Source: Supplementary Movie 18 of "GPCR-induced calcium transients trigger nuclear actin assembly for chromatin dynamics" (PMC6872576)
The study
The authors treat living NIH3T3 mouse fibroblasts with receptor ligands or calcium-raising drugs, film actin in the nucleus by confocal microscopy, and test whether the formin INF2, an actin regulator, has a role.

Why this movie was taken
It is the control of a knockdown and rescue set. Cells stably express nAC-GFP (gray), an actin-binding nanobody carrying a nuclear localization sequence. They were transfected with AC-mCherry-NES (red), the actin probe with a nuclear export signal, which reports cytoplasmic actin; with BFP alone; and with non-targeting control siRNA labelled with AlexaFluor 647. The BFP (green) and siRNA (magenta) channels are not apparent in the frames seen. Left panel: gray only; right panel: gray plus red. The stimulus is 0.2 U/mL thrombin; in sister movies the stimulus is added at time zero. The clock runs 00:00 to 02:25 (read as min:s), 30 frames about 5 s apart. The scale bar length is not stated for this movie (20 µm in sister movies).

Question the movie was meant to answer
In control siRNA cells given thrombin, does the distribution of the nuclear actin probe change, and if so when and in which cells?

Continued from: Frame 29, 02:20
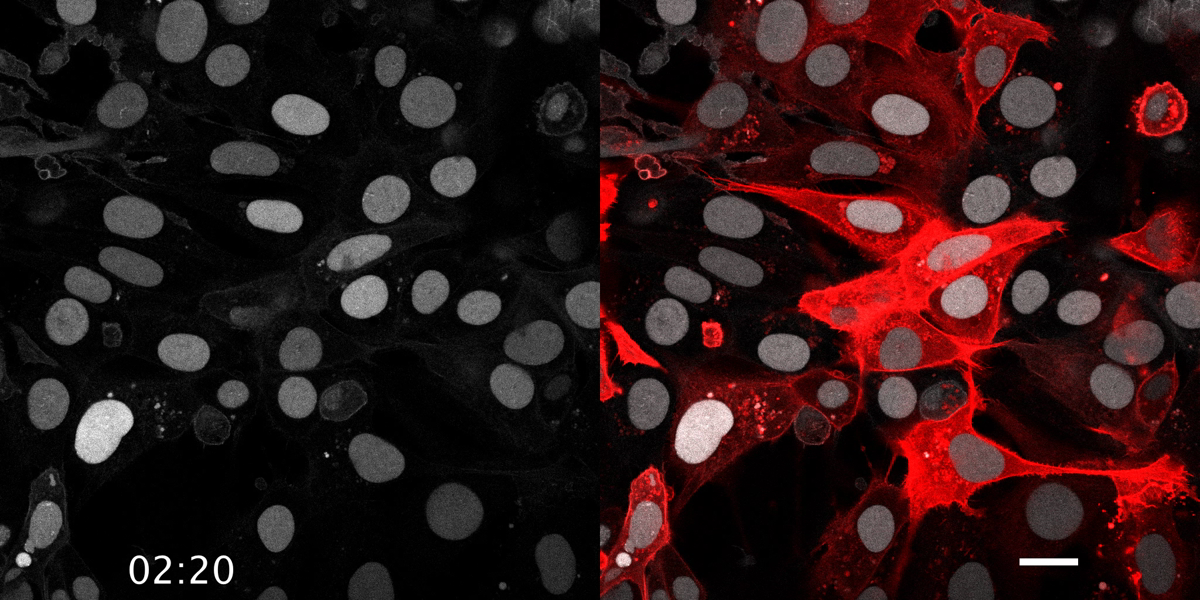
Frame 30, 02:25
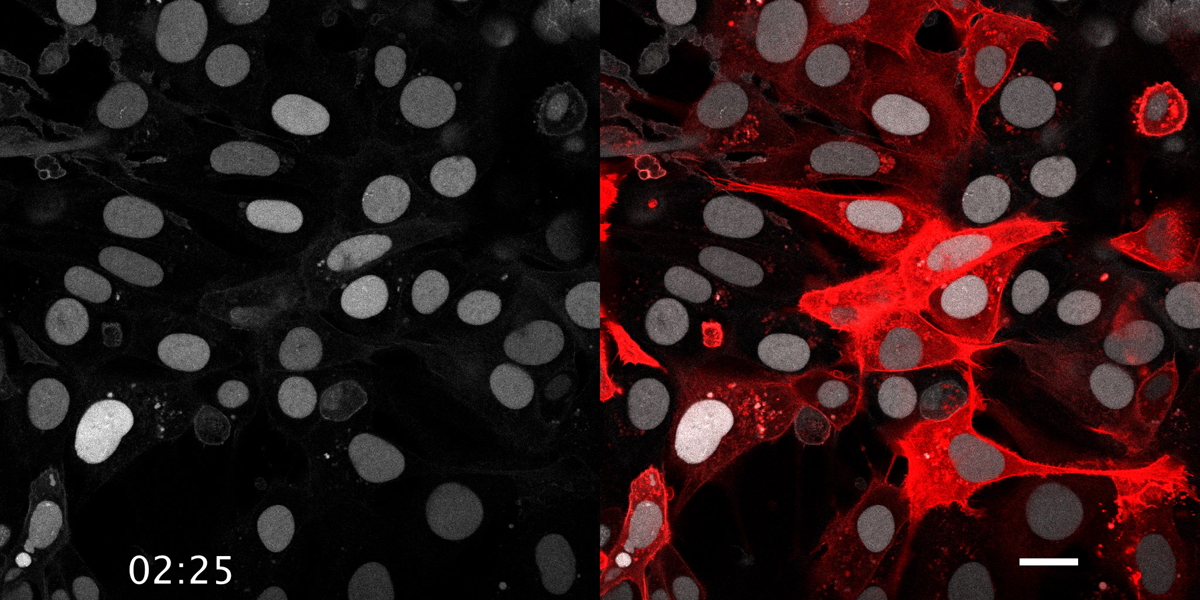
The nuclear actin pool does not visibly change in these last 5 s, so the system ends the movie largely disassembled, with nAC-GFP diffuse in almost every nucleus and no new rim or cap forming. Thrombin signalling is therefore not visibly driving a second round of assembly, although a later one cannot be excluded.

The curved streak in the dim nucleus and the edge streak beside the cluster remain as they were at the start of the movie, which supports reading them as structures independent of the response. A weak mesh in the nucleus at the margin of the field is the main trace of the response itself.

AC-mCherry-NES still marks the wedge where nAC-GFP is dimmer in the elongated nucleus, and the cell margins and long extension hold. These control cells thus show a transient nuclear response that differs between cells, paired in several AC-mCherry-NES cells with a transient shift of cytoplasmic actin towards the nucleus and back. INF2's role can be judged only against the knockdown and rescue.

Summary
NIH3T3 fibroblasts hold a nuclear actin pool that can assemble quickly and reversibly. Thrombin is known to act through PAR1, Gq and IP3 to raise calcium, which probably activates a formin; neither calcium nor formin activity is measured here. At 00:00–00:10 nAC-GFP is nearly even in most nuclei. By 00:15 the first partial rims form at the envelope, and by 00:20 many nuclei also have specks or grain, consistent with short filaments at the envelope and inside. The response keeps growing and spreading to about 00:40, when the strongest cap is about 2.7 times as bright as its interior. It softens by 01:00, clearly reverses by 01:20 and is almost gone by 02:00. Cytoplasmic actin cycles in parallel: in several cells AC-mCherry-NES accumulates around the nucleus from 00:15–00:20, peaks at about 00:40–00:55 and is back near its start by 01:40–02:00, while some cell margins dim and then recover. This matches the INF2-dependent calcium-mediated actin reset of other cells (PMC5140269). A small focus shift at 00:05 contributes to the early dimming at margins, but not to the rise and fall around nuclei. The long extension persists, without gross contraction.

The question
Yes: the nuclear probe redistributes transiently. Compared with 00:00, the 00:20 frame shows partial rims in the elongated cluster nucleus, the brightest nucleus and the isolated egg-shaped nucleus, and grain in many others. Between 00:25 and 00:45, at least 16 of 28 measurable nuclei are more than 25% more textured than at the start and end; a large round nucleus and several others stay nearly smooth. The same measure finds none of 29 nuclei in the sister thrombin movie with INF2 siRNA, nor any perinuclear AC-mCherry-NES rise there, and 2 of 21 nuclei in the rescue movie. This supports a need for INF2, from one field each. The movie answers whether and when clearly, but which cells only partly: the siRNA and BFP signals are not apparent, so responders cannot be matched to transfection. Without an unstimulated recording it cannot by itself prove that thrombin causes the change.

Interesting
First, nuclear and cytoplasmic responses can separate. Two bright nuclei stay smooth while AC-mCherry-NES rims rise by about a third or more around them and fade on the usual schedule. I am fairly sure of the pattern in this optical section; a nuclear limit, such as less INF2 at the inner membrane or a weaker nuclear calcium signal, is a guess. Compartment-specific calcium reporters, INF2 staining and z-stacks would test it.

Second, assembly is polarised: caps stay at the same end of the elongated and egg-shaped nuclei for about a minute. Formin or calcium release may be concentrated at one part of the envelope. I am fairly sure of the asymmetry, though a tilted nucleus in one section could exaggerate it. Fast z-stacks with nuclear calcium and INF2 reporters would test this.

Third, an AC-mCherry-NES wedge over the elongated nucleus grows from about 00:15, alongside the cap, and does not reverse; nAC-GFP there falls to about 0.7 of the rest of the nucleus. A weaker overlap was already present at 00:00, so it may be an existing fold that deepens, or partly slow focus drift. I am moderately sure of an indentation; a lamin marker, z-stacks and Rho-kinase inhibition could test it. The two streaks still present at the end were there at 00:00 and are probably unrelated to the response.

